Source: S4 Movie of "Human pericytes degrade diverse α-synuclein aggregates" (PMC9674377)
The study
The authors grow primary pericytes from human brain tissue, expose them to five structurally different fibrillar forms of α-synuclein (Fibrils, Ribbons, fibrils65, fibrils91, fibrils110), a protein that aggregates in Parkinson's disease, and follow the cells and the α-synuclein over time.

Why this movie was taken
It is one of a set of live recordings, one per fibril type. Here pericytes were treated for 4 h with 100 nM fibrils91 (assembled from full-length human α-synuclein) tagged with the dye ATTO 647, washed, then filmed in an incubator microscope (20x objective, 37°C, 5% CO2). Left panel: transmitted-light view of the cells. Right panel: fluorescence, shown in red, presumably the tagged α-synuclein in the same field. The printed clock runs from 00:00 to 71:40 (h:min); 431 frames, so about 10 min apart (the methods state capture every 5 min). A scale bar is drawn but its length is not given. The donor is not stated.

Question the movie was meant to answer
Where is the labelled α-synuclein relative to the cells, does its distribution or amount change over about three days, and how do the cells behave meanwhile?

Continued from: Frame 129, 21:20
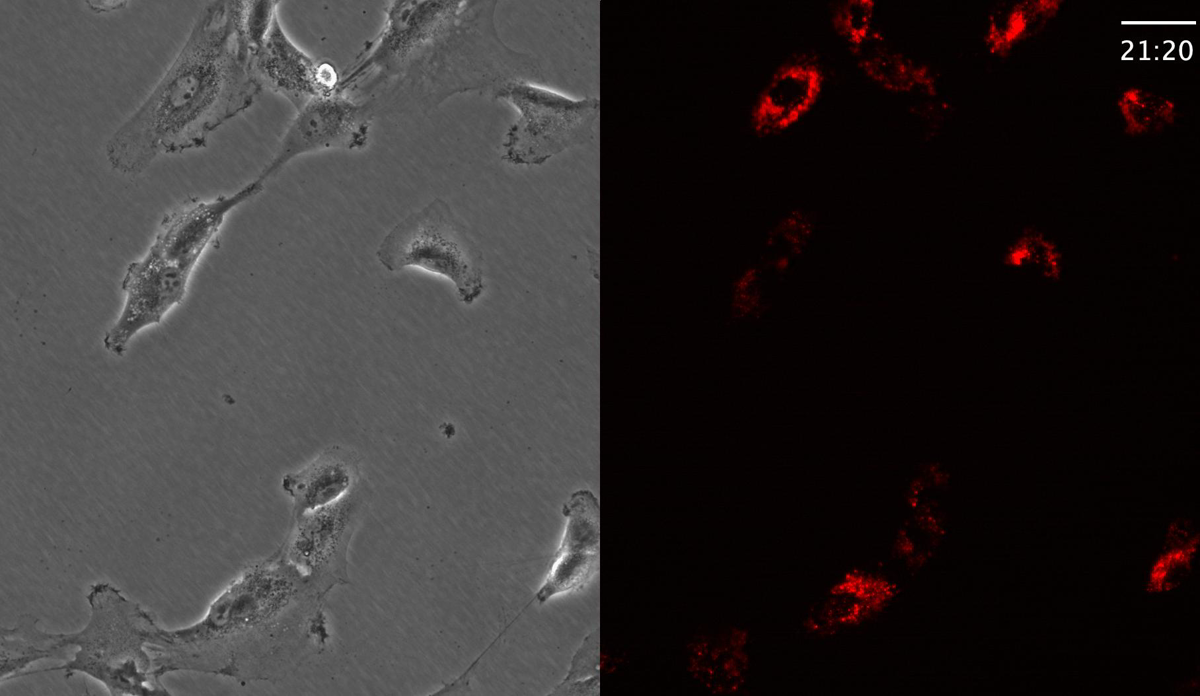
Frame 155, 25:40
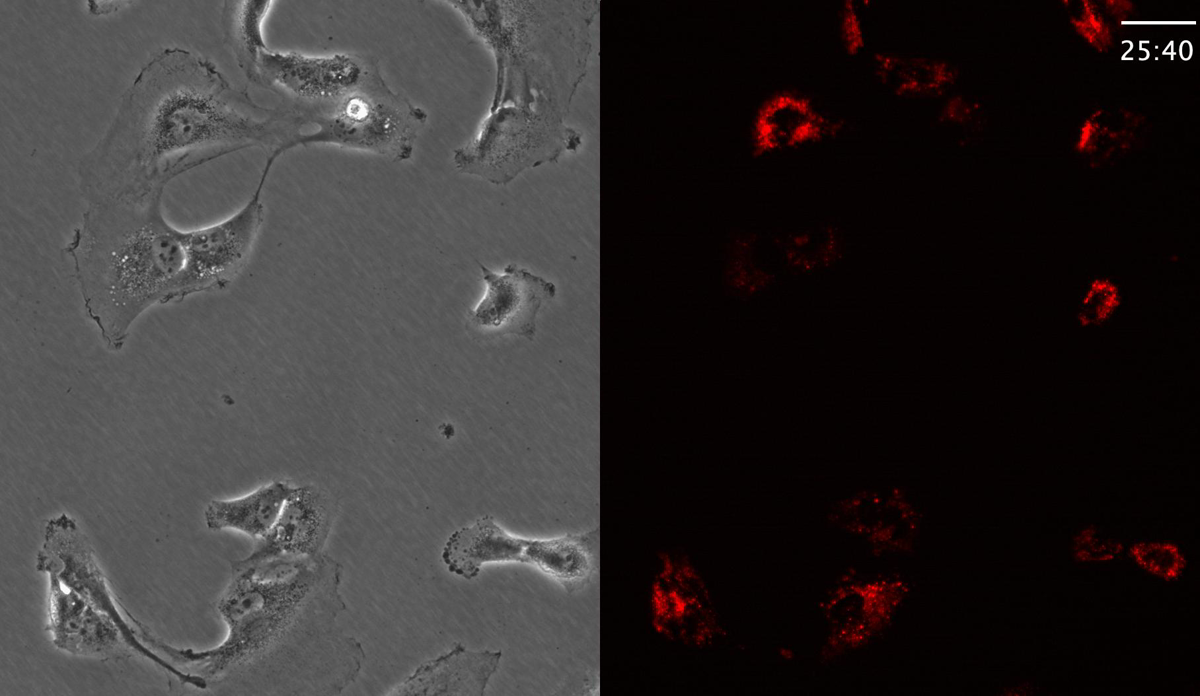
The loaded pericyte of the upper group spreads rather than migrates, and its α-synuclein stays behind as the cell margin advances. Its broad lamella meets the vesicle-rich pair from about 23:00, leaving a smooth-edged gap probably held open by tension. The ATTO 647-fibrils91 ring becomes a triangular perinuclear mass while the lamella stays almost unlabelled. The pair flattens and remains dim, so renewed contact again gives no visible bulk transfer.

The small phase-bright ball left by the blebbing cell stays compact, shifts from the junction onto the third dim neighbour by about 25:10, and carries only faint, diffuse label. It does not respread, which favours a dying cell or fragment.

The solitary pericyte draws out, then contracts from about 24:10 while moving away, and its cargo closes again into a compact ring.

In the lower group, a rounded, heavily loaded cell comes in from the field edge at about 25:00 beside a weakly labelled pericyte, so arrival of a labelled cell explains the local gain better than fresh uptake or transfer. Near the opposite edge, two bodies part across a narrow neck with unequal loads. They are the two cells, each with its own nucleus, that contracted together at about 21:00, so this is separation of neighbours and not division.

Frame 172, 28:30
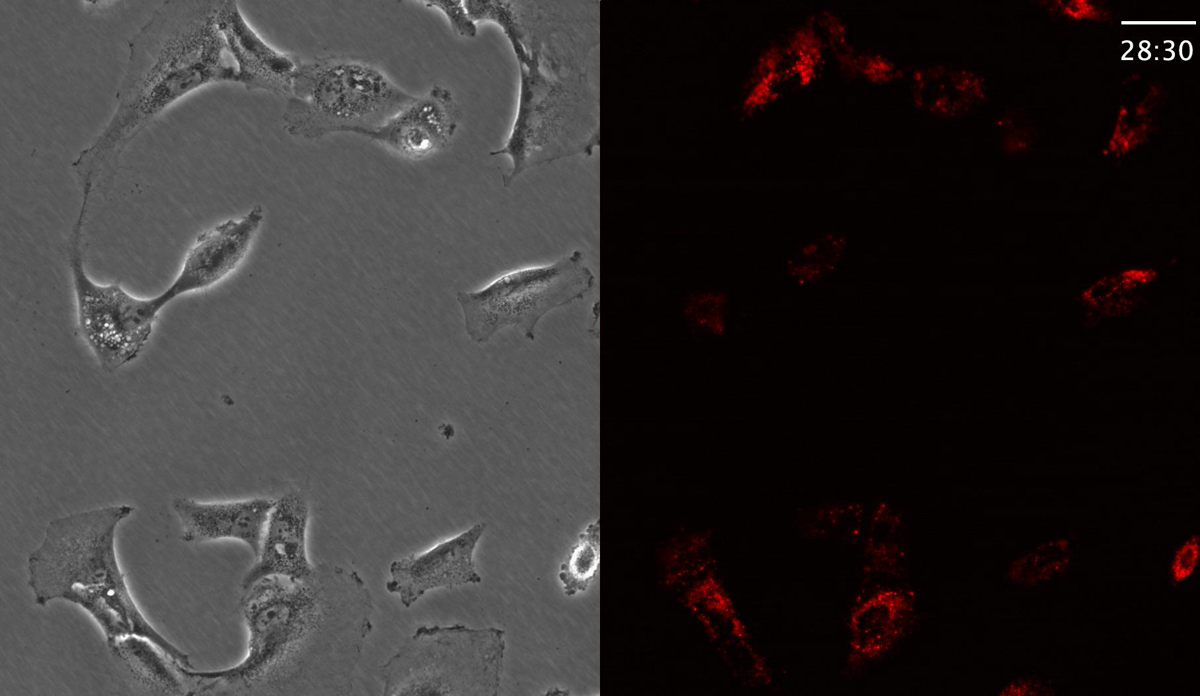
The pericytes are contracting and pulling apart, and each carries its own α-synuclein along. The clearest case is the pair joined by a narrow neck near the field edge. One body rounds by 26:40, and the neck gives way by 27:00. The dimmer partner recoils into a small, blebby ball, probably as stored actomyosin tension is released, then respreads as a spindle by 27:30. Its ATTO 647-fibrils91 looks brighter while compact and faint once flat, so cell thickness alone changes apparent load. The other body stays rounded and bright. Both were separate nucleated cells hours earlier, so this is not the end of a division.

The third dim neighbour has probably engulfed the dead-looking body lying on it. From about 26:30 the ball loses its bright rim and becomes a round inclusion holding one refractile fragment, which moves with the cell to 28:30. Collapse of the body while lying on top of the cell is the alternative.

The upper loaded pericyte withdraws its lamella from the vesicle-rich pair, leaving a thin strand. The pair separates to a tether, and its summed label at 28:30 is close to that at 21:20, so its fainter look when flat did not mean loss. The solitary pericyte respreads, its ring opening along its new axis. In the lower group, the newcomer's cargo elongates beside a neighbour that stays weakly labelled, which favours arrival over transfer.

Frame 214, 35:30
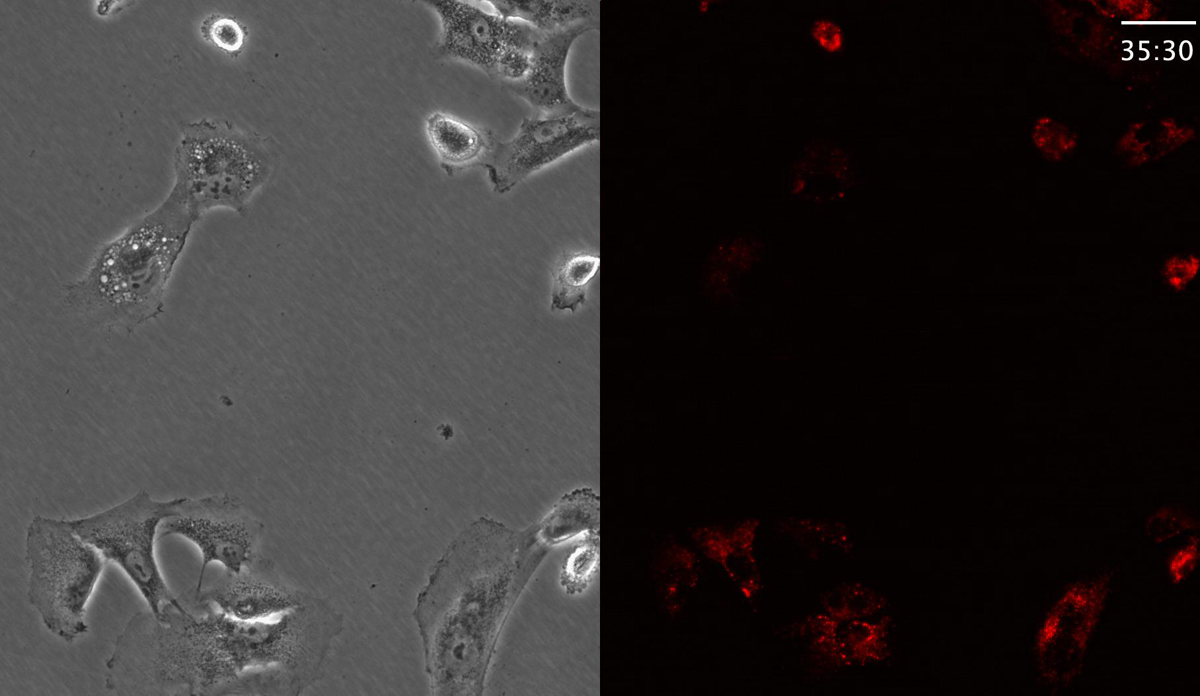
The upper group breaks up as its pericytes contract, and their α-synuclein condenses with them. The loaded pericyte's strand to the vesicle-rich pair breaks at about 31:10; the cell pulls back, and by 33:10 is probably the phase-bright ball left in its place. Its former neighbour, released from a long stretch, keeps a tail until 34:30, draws it in by 35:00, then rounds too. ATTO 647-fibrils91 shrinks to a compact patch in each. The first stays round for over two hours without dividing, so detachment or stress is as plausible as mitosis. The blebby edge cell, still round since about 26:40, also outlasts a typical mitosis, but no loaded cell has visibly lysed or spilled its cargo.

The vesicle-rich pair closes up, stretches to a tether and closes again, still dim; its refractile vesicles now look larger, whatever their content.

In the lower group, the loaded cell narrows and then flattens by about 33:00, scattering its puncta, while an adjoining partner stays sparse. A broad pericyte with scattered puncta moves in beside the blebby edge cell. Packing again follows cell shape, with no visible bulk transfer.

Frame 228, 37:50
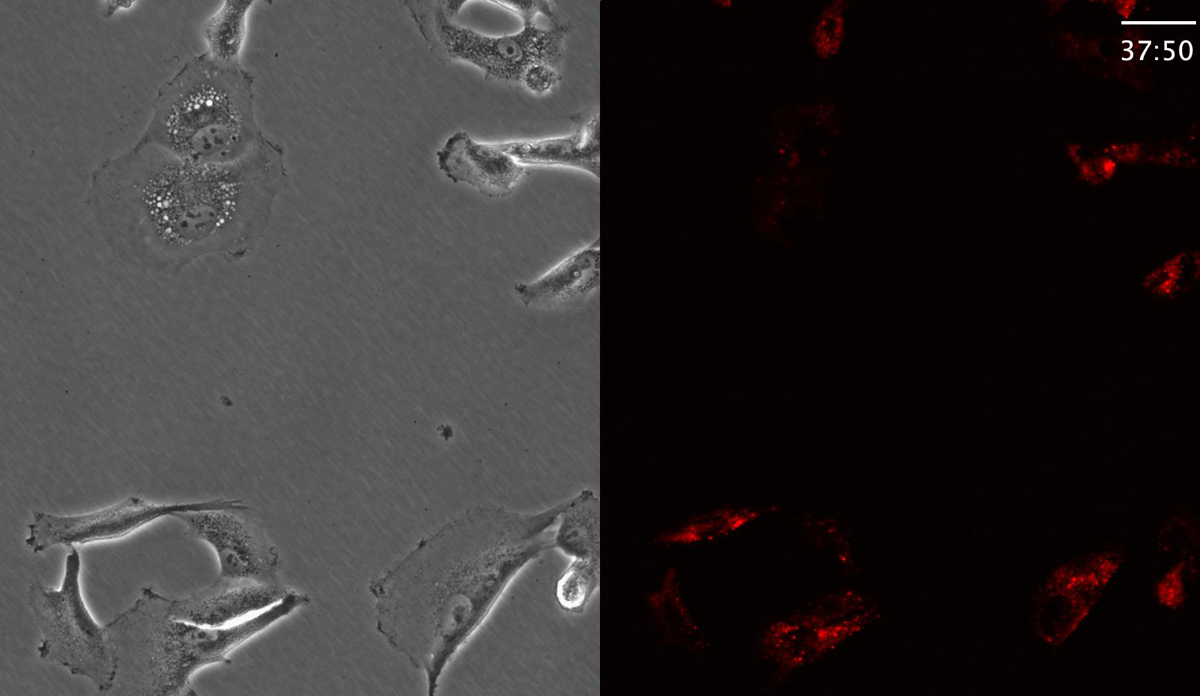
Three of the rounded pericytes reattach and respread, so they were alive and their rounding was reversible. The former neighbour flattens first, merging visually with the adjoining cell by 35:50 and later sending out a fan-shaped lamella. A rounded cell at the field edge spreads into a spindle by about 37:00. The upper loaded ball holds out until about 37:30, then elongates as one cell with one ATTO 647-fibrils91 store. No second daughter is visible, so transient loss of adhesion now looks likelier than mitosis. The ball beside the broad lower pericyte stays round.

In the lower group, the forked loaded cell loses its thin process between 36:40 and 37:00 and becomes a spindle. Bright puncta near the process tip return to the body, so withdrawal brings cargo home; packing probably explains the brighter label.

The vesicle-rich pair closes up, spreads and stays dim. Where the respread neighbour overlaps its partner, puncta span both cells, so exchange there cannot be judged.

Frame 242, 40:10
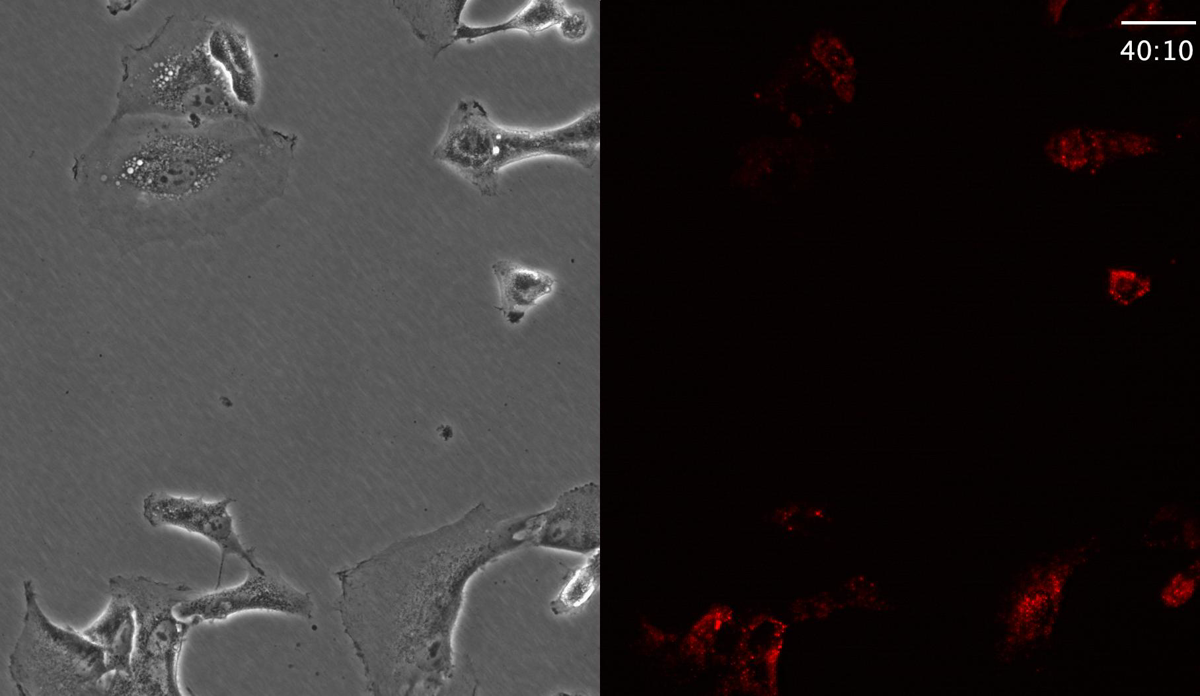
The pericytes are swapping contacts again, and the lower group's loaded spindle carries its α-synuclein into new company. It thins its bridge to the weakly labelled partner from 38:40 and pulls free by about 39:20 as a compact body. By 40:10 it has wedged between the lower cells. Its ATTO 647-fibrils91 travels as one packed store, while the released partner keeps only sparse puncta, so this long contact ended without visible bulk transfer. Label among the crowded lower cells now reflects this arrival, and exchange there cannot be judged.

The small edge pericyte snaps its trailing tail at about 40:00 and recoils into a triangle, probably under actomyosin tension, with its cargo ringing the nucleus. The upper loaded cell crawls onto the vesicle-rich pair, bringing its label; overlap can explain puncta near their junction, and the lower member stays dim.

The remaining ball puts out a lamella, flattens around 39:50, then becomes phase-bright again but elongated. It is alive, though its adhesion is still unstable.

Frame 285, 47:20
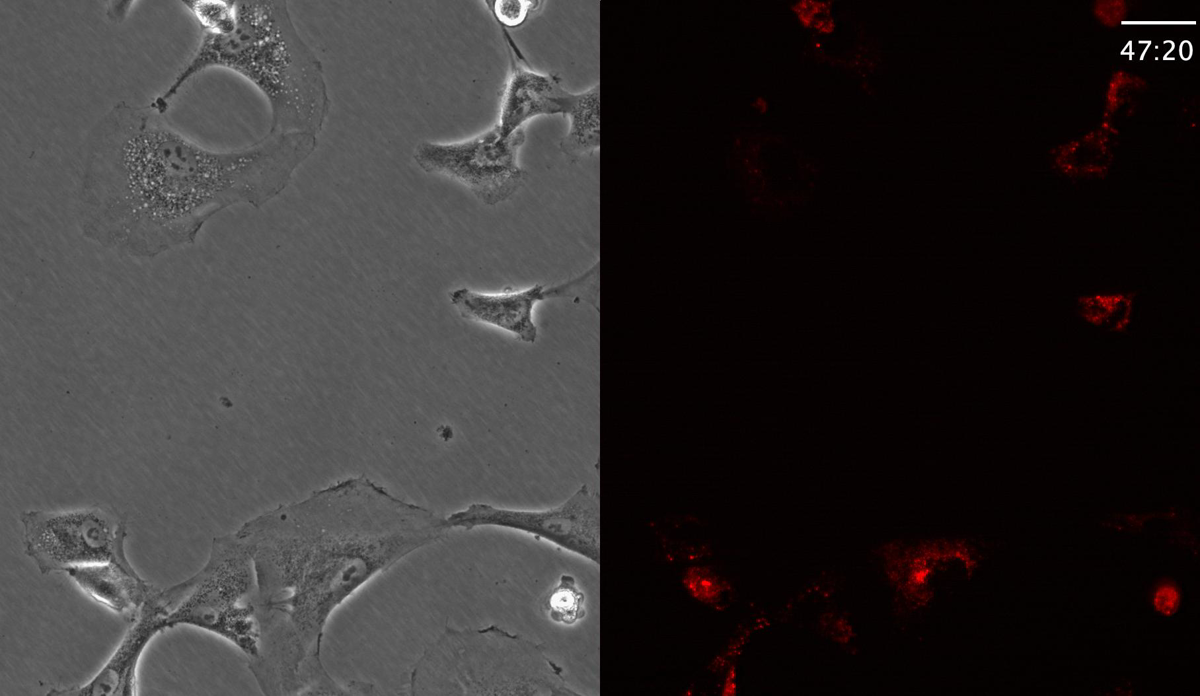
The pericytes keep their α-synuclein through another round of contact and separation, while one cell is failing to stay spread. In the lower group, the broad loaded pericyte presses against its weakly labelled partner from about 42:30 and touches a field-edge neighbour by 45:00. Its ATTO 647-fibrils91 gathers into a crescent around one side of the nucleus, probably as endolysosomes re-centre; both partners stay sparse, again without bulk transfer.

The nearby ball rounds fully by 41:20, stays so, and is blebby by 47:20. Such prolonged rounding without division suggests stress, perhaps early death, but its label stays confined. Its smooth fluorescence may reflect thickness as much as dispersed cargo.

The triangular edge pericyte elongates, rounds at 45:00 and respreads, so rounding remains reversible there.

The upper loaded cell slides toward the field edge but still touches the vesicle-rich pair. The pair opens a smooth gap from about 46:20 and stays dim. One strongly labelled, phase-dark clump rides the tip of the upper member's process, stretched across to its partner. That clump already lay in the upper member at the pair's border before the loaded cell crawled on, so it is not residue from that visit. Nearby, one label mass separates into two bodies, probably the overlapping cells sliding apart.

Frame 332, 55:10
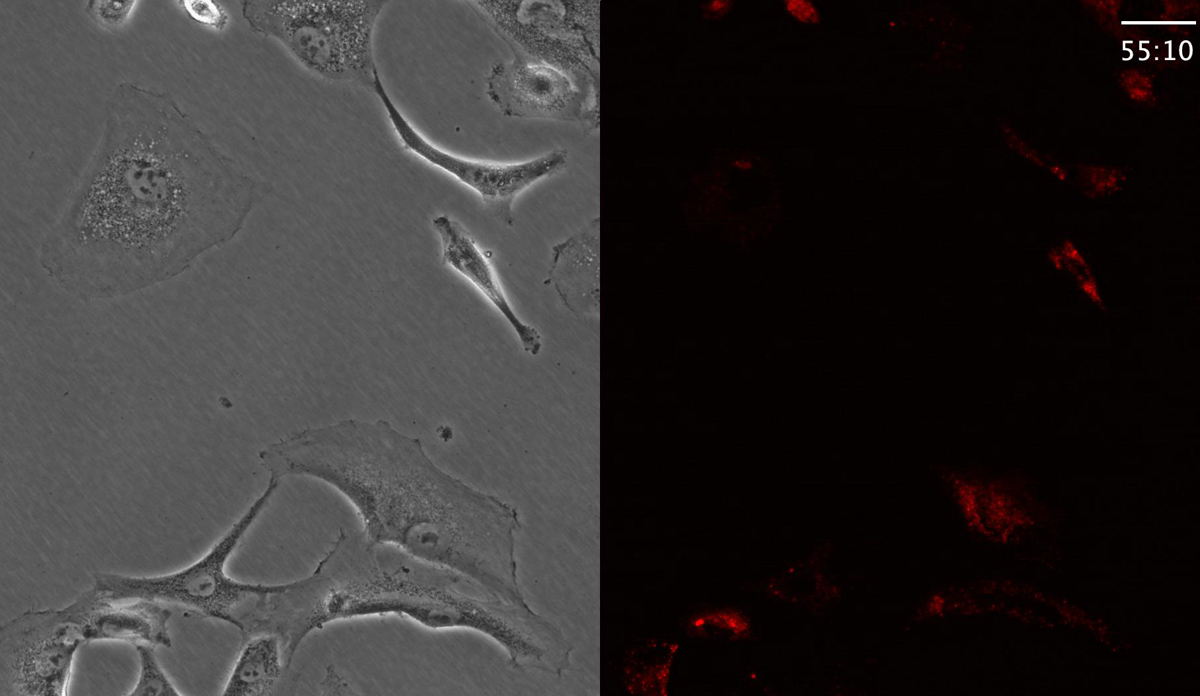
A pericyte hands labelled material to its neighbour. The clump of ATTO 647-fibrils91 at the tip of the upper vesicle-rich cell's process meets the lower member at about 49:00; by 50:20 the process has let it go, and it then moves with the lower cell, lying beside its nucleus by 55:10. Nothing shows whether it was swallowed or merely stuck on, and the rest of each cell stays dim. The two cells then stretch to a tether by 53:40 and part.

A second clump is left behind in the lower group: as a sparse cell's process thins and breaks at about 53:40, its labelled clumps stay on the lamella of the cell that entered beneath, and sit at that cell's end by 55:10. Retraction can therefore strand cargo.

Nearby, a loaded cell rounds into a phase-bright ball by 50:00 and flattens from about 52:30 without dividing; its label is smooth in the ball and punctate again once spread, so thickness, not spilled cargo, made it smooth. The older blebby ball leaves view by about 53:50, its fate unknown. The broad loaded pericyte drops its field-edge neighbour by 48:50. As it spreads, its brightest puncta fall by about 40% by 53:50, but its summed label by only about 10%, so spreading explains most of the dimming.

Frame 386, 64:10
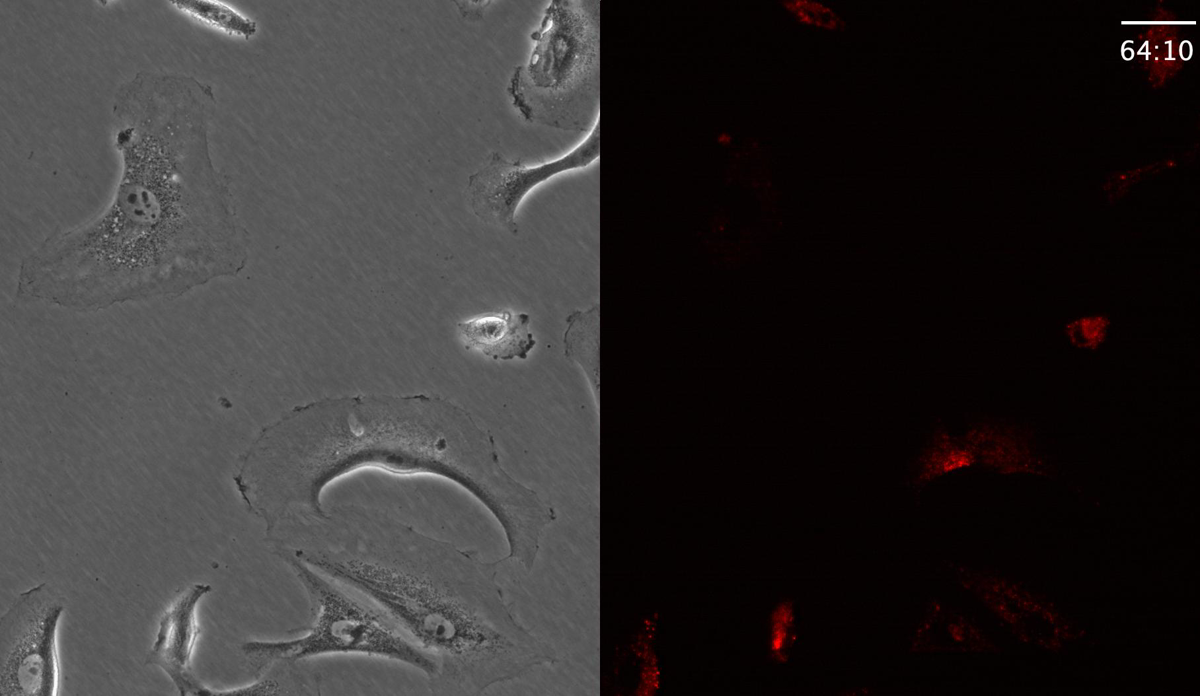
The pericytes part from further contacts with their main α-synuclein loads still distinct, while the labelled clumps that changed hands stay with their holders. The broad loaded pericyte polarises between about 61:10 and 64:10: its trailing side lifts into a tense, phase-bright concave edge opposite a wide ruffled lamella, probably as rear contractility pulls against the remaining adhesions. Its ATTO 647-fibrils91 is densest along that inner edge and nearly absent from the lamella, so cargo stays with the cell body.

The edge spindle spreads by 58:10 to touch an incoming vesicle-rich cell, frees itself by 61:10, then draws up into a small, ruffling cell. Its nuclear ring compacts with it, and the departing neighbour shows no obvious gain.

In the lower group, the clump stranded on a neighbour's end is met by the extending sparse cell at 56:30, travels with that cell from about 57:30 and lies beside its nucleus by 63:30, so a pericyte can collect cargo left outside its body. A packed, loaded cell joins these sparse partners, then separates after 62:40; two sparse cells remain side by side.

The large vesicle-rich pericyte develops a concave edge and stays dim. The clump it received shifts from the nucleus toward the margin from about 57:30, next to other phase-dark bodies.

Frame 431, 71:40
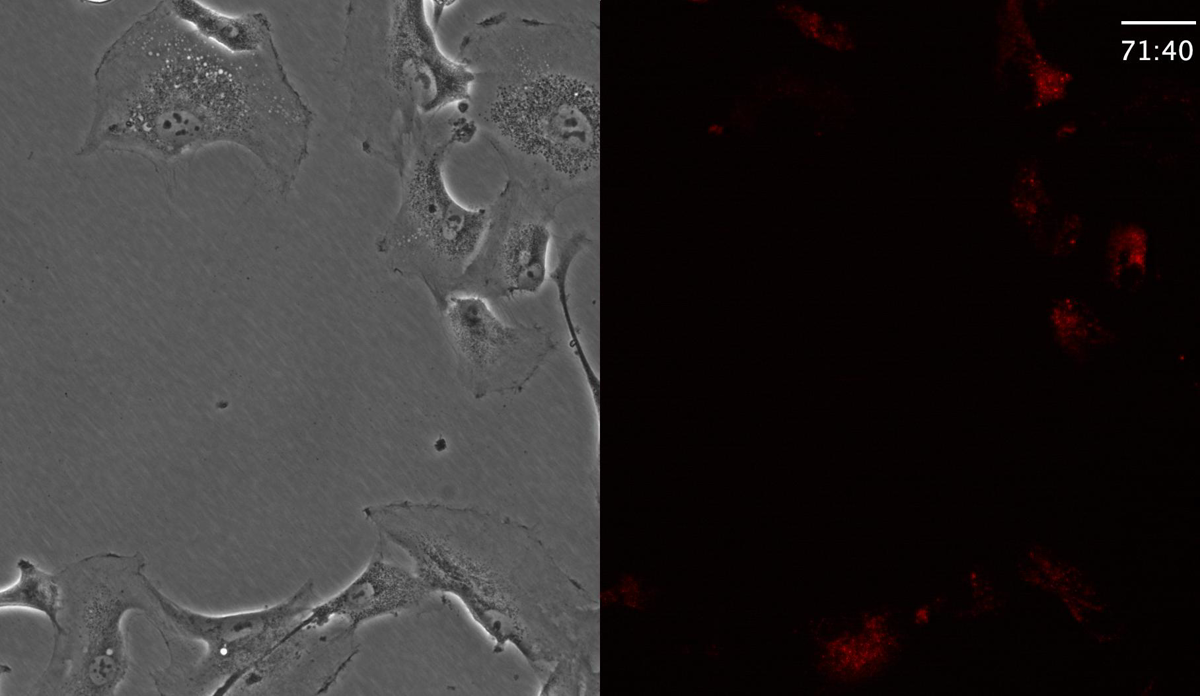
The broad loaded pericyte completes the polarisation seen at 64:10: it releases its far end, draws into a narrow crescent by 66:40, then crawls into the lower group by 70:20. Its ATTO 647-fibrils91 first rings the nucleus, packs densely by 68:00, then spreads into puncta as the cell flattens, consistent with vesicles following cell shape. The sparse partners remain dim. The labelled patch at their junction is the clump the sparse cell has carried, now pressed against the loaded cell, so a new exchange there could not be told from overlap.

The vesicle-rich pericyte thins and retracts a tail between 68:00 and 70:30, keeps its acquired clump, and presses against a labelled spindle without visible gain. Nearby, a sparse cell withdraws its stretched process from an arriving loaded cell; a phase-dark, weakly labelled clump at that cell's edge comes free at about 70:10 and lies between the cells, probably shed material or an adherent remnant. The ruffling small cell respreads with its own puncta.

After almost three days the label is still punctate, mainly cell-associated and unequal between cells. Over the movie's second half the broad pericyte's summed label stays within about a fifth of its 37:50 value, while the small edge cell loses about 30%. This supports long retention with occasional exchange of single clumps; persistence of dye after protein breakdown cannot be excluded.

